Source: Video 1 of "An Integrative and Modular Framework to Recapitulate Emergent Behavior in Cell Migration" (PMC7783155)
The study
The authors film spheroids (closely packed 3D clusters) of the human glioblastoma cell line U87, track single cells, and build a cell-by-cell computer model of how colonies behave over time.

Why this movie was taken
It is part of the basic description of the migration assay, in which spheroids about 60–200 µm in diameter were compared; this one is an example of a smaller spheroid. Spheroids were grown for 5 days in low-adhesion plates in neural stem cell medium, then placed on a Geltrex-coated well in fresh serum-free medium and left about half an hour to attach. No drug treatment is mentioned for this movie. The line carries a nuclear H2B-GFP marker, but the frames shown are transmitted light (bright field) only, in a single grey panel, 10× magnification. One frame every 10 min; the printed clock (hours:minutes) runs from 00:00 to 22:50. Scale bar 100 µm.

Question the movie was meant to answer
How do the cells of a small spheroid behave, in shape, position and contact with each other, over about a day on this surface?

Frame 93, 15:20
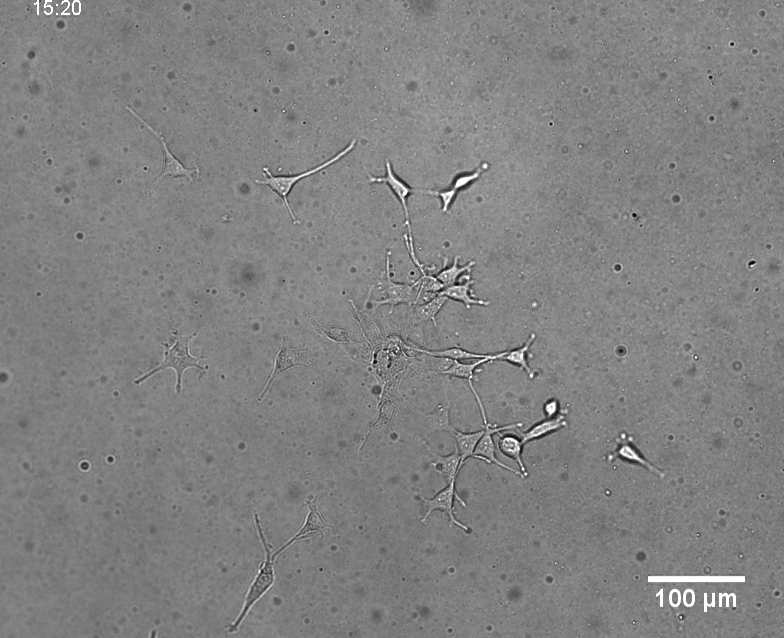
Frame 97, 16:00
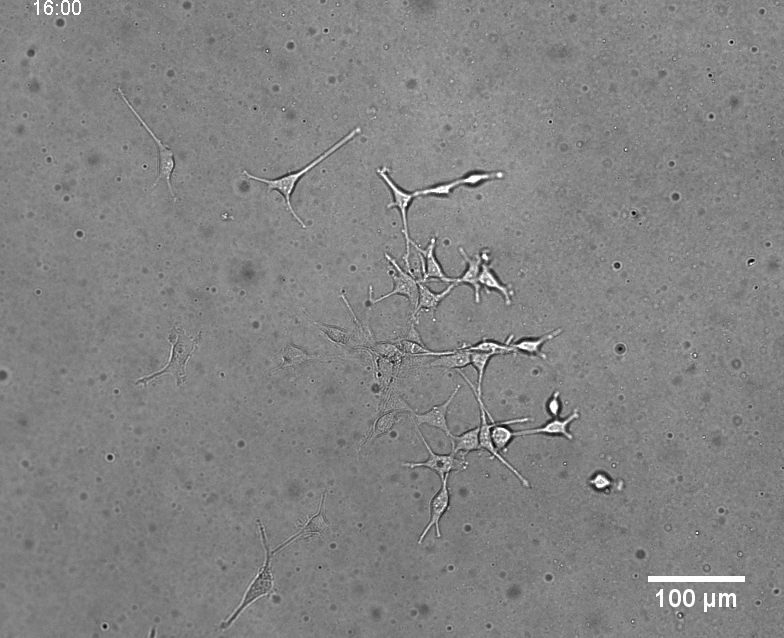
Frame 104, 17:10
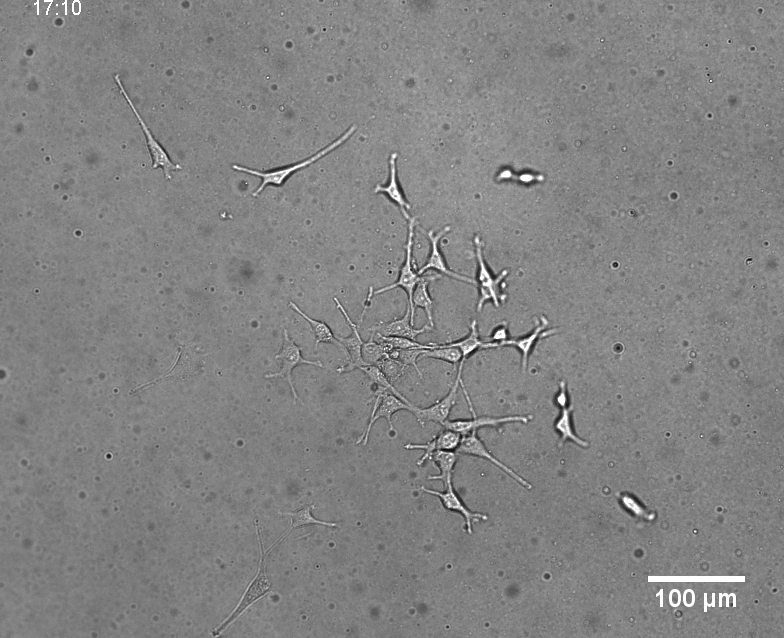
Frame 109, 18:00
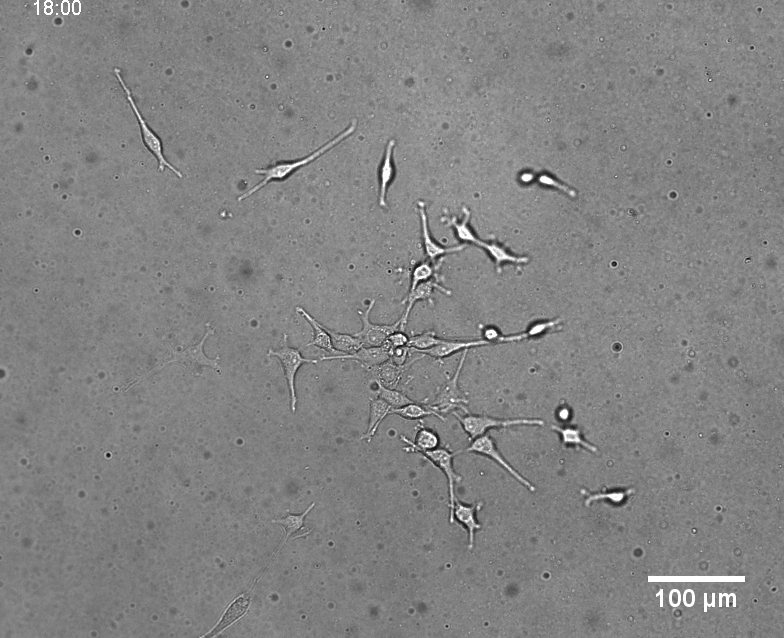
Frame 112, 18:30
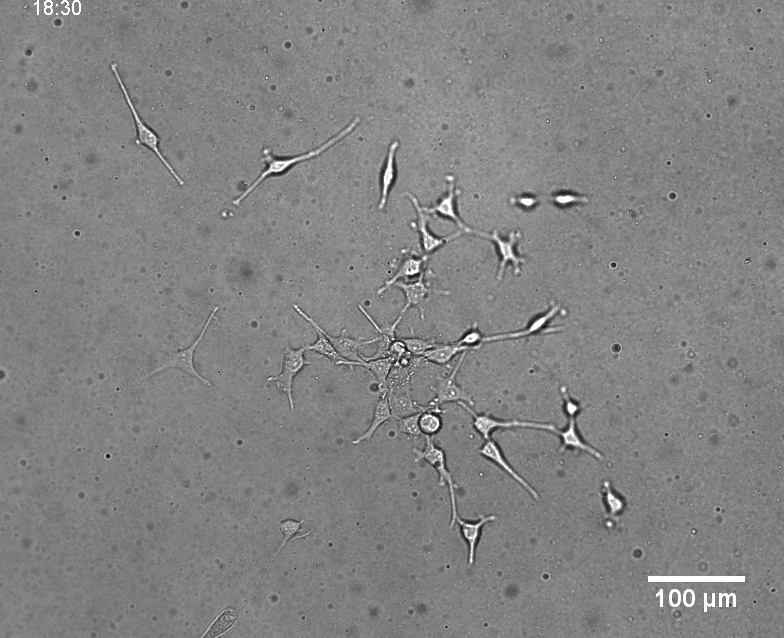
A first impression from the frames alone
A persistently round cell returns to the core while most cells disperse. The large round cell sits well out in the lower-right group at about 15:00, then moves inward almost steadily until a round cell of similar look lies in the core at 19:30–19:50. I estimate roughly 100 µm or more of net inward displacement. It is round for most of this and does not visibly divide. Earlier, a dark round cell was displaced about 80 µm outward over spread neighbours (03:30–05:50). Together these suggest that poorly spread cells are cargo whose direction depends on which neighbours pull. The cell may be large because it is polyploid or in prolonged arrest, which is a guess.

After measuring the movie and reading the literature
A rounded tumour cell rejoins its colony's core
In a small brain-tumour cell cluster that is spreading out, one large, mostly round cell (followed as one cell, though two crowded moments leave some doubt) moves about 115 micrometres back to the centre in five hours; it also sends out its own arm, so it is not clearly passive cargo.

What cannot be tested comes first. The nuclear channel is not supplied, no contact was cut, and neighbours were not tracked, so neither the identity of this cell nor the cause of its motion can be proved. These results concern one cell here and one in Video 4.

Small U87 spheroids on Geltrex fall apart into spread, branching cells. One large round cell goes the other way. From 15:00 to 20:00 (frames 91-121) it travels 115 µm net, nearly all toward the core, with 25 of 30 steps inward. Surface specks moved only about 5 µm meanwhile, so drift and gel contraction do not explain it, although the specks show that the colony draws the surface inward early on.

Identity is probable, not secure. At 103 the cell is squeezed among three neighbours and at 117 it flattens. The two largest steps fall at precisely those moments, which counts against certainty. The earlier dark round cell that moved 84 µm outward (frames 23-37) cannot be called the same cell, because it enters a knot at 36-40.

Is it cargo? When visibly alone (57-67) it makes 13 µm net; among neighbours its progress is directed. One large step follows loss of a neighbouring arm's outer attachment, but that movement is mostly sideways and is one event. The cell is not inert: it grows processes at 76-83 and 93 and elongates in the core at 122-124. Contact is present throughout the inward run, so the reader's test, inward motion before contact, cannot be applied here.

In Video 4 a round cell makes 99.5 µm net toward the spheroid, about 87 µm after allowing for a nearby speck. It slides 81.5 µm inward beside a spread cell's process and 37.5 µm back, yet also moves 45.4 µm inward with no visible contact. Its step size is about 14 µm beside the process and 11-12 µm away from it. So a neighbour's pull is not required for a round cell to move inward, and a track role is only suggested. No return was found in Video 3, and Video 2 was not resolved.

Polyploidy or arrest stays a guess: the cell is about 21-23 µm across, and bright field cannot read DNA.

The source paper already reports a cell pulling another outward and cells returning after hours, and prints frames of this movie without remarking on the round cell. Contact pulling and attractant-driven aggregation are known in other tumour gels. I conclude that the return is real if the cell is one cell, passive cargo is unproven, and the case is a modest variant of known re-clustering.

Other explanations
1. Passive cargo pulled by neighbours (about 15%). For: continuous contact; little net travel when alone; the 11.3 and 17.6 µm steps at 102-104 follow loss of an outer attachment of a neighbouring arm. Against: that is 1 event of 1, of 2 largest steps, at an ambiguous frame and mostly sideways; own processes and elongation; no tether measured to shorten; Video 4 cell moved 45.4 µm inward without visible contact.

2. Two or more different round cells, a swap at 103 or 117 (about 25%; overlaps the others because it concerns identity). For: crowding, and the largest steps occur there. Against: same cell number before and after, similar size. For the earlier outward cell a swap at 36-40 is about even odds.

3. Self-generated chemoattraction, the authors' account (about 15-20% as main cause; may contribute to the best explanation). For: late, inward, and contact-free inward movement in Video 4. Against: several outer cells in this movie stay out at the same time (by eye, not measured).

4. Gel contraction or drift as the whole cause (<3%): about 5 of 115 µm here, about 20 of 99.5 µm in Video 4.

5. Polyploidy or prolonged mitotic arrest: untestable without GFP. Process formation and elongation without division argue against continuous arrest (inference); polyploidy neither supported nor excluded.

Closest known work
Nearest: PMC7783155 (source, opened): same culture; pulling in pairs and return to the colony both reported. Left as new: only a frame-by-frame description of one rounded cell doing this, with its own processes, and of the substrate displacement.

PMC4607978 (opened): cells and clusters in Matrigel aggregate through a proposed diffusible attractant; different line (PC3), 3D, days to weeks.

PMC4366230 (opened): facilitator and probe cells contract and pull aggregates together, also in a line listed there as U87-derived; fast 'dervish' cells do not rejoin aggregates. Same: contact-mediated pulling. Differs: whole aggregates, 3D, late times.

Abstract only, not opened: PMC11069407 (glioblastoma spheroids draw collagen inward); PMC6212459 (U87 invasion and adhesion heterogeneity); PMC9865596 (polyploid giant U87 cells after irradiation); PMC3228695 (amoeboid migration in glioma lines after SOX2 knockdown).

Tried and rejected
Drift and gel movement as the cause: too small. Plain phase correlation was unreliable (zero in one corner, up to 13.6 px in another), so specks were tracked; low-correlation specks in a check were ignored. Joining the early outward cell to the later one: not secure at 36-40, so the 23-40 value in a check is not used. Division: no cleavage through the two-lobed frames 113-116. Ring-fit radius as a size trend: it locks to different phase rings as focus changes. My first draft cited Video 4 frames 59-62 as inward contact-free motion; the coordinates in a check show it was sideways and slightly outward, so this was corrected. Searches on hitchhiking and tug-of-war returned mostly bacteria and sport.

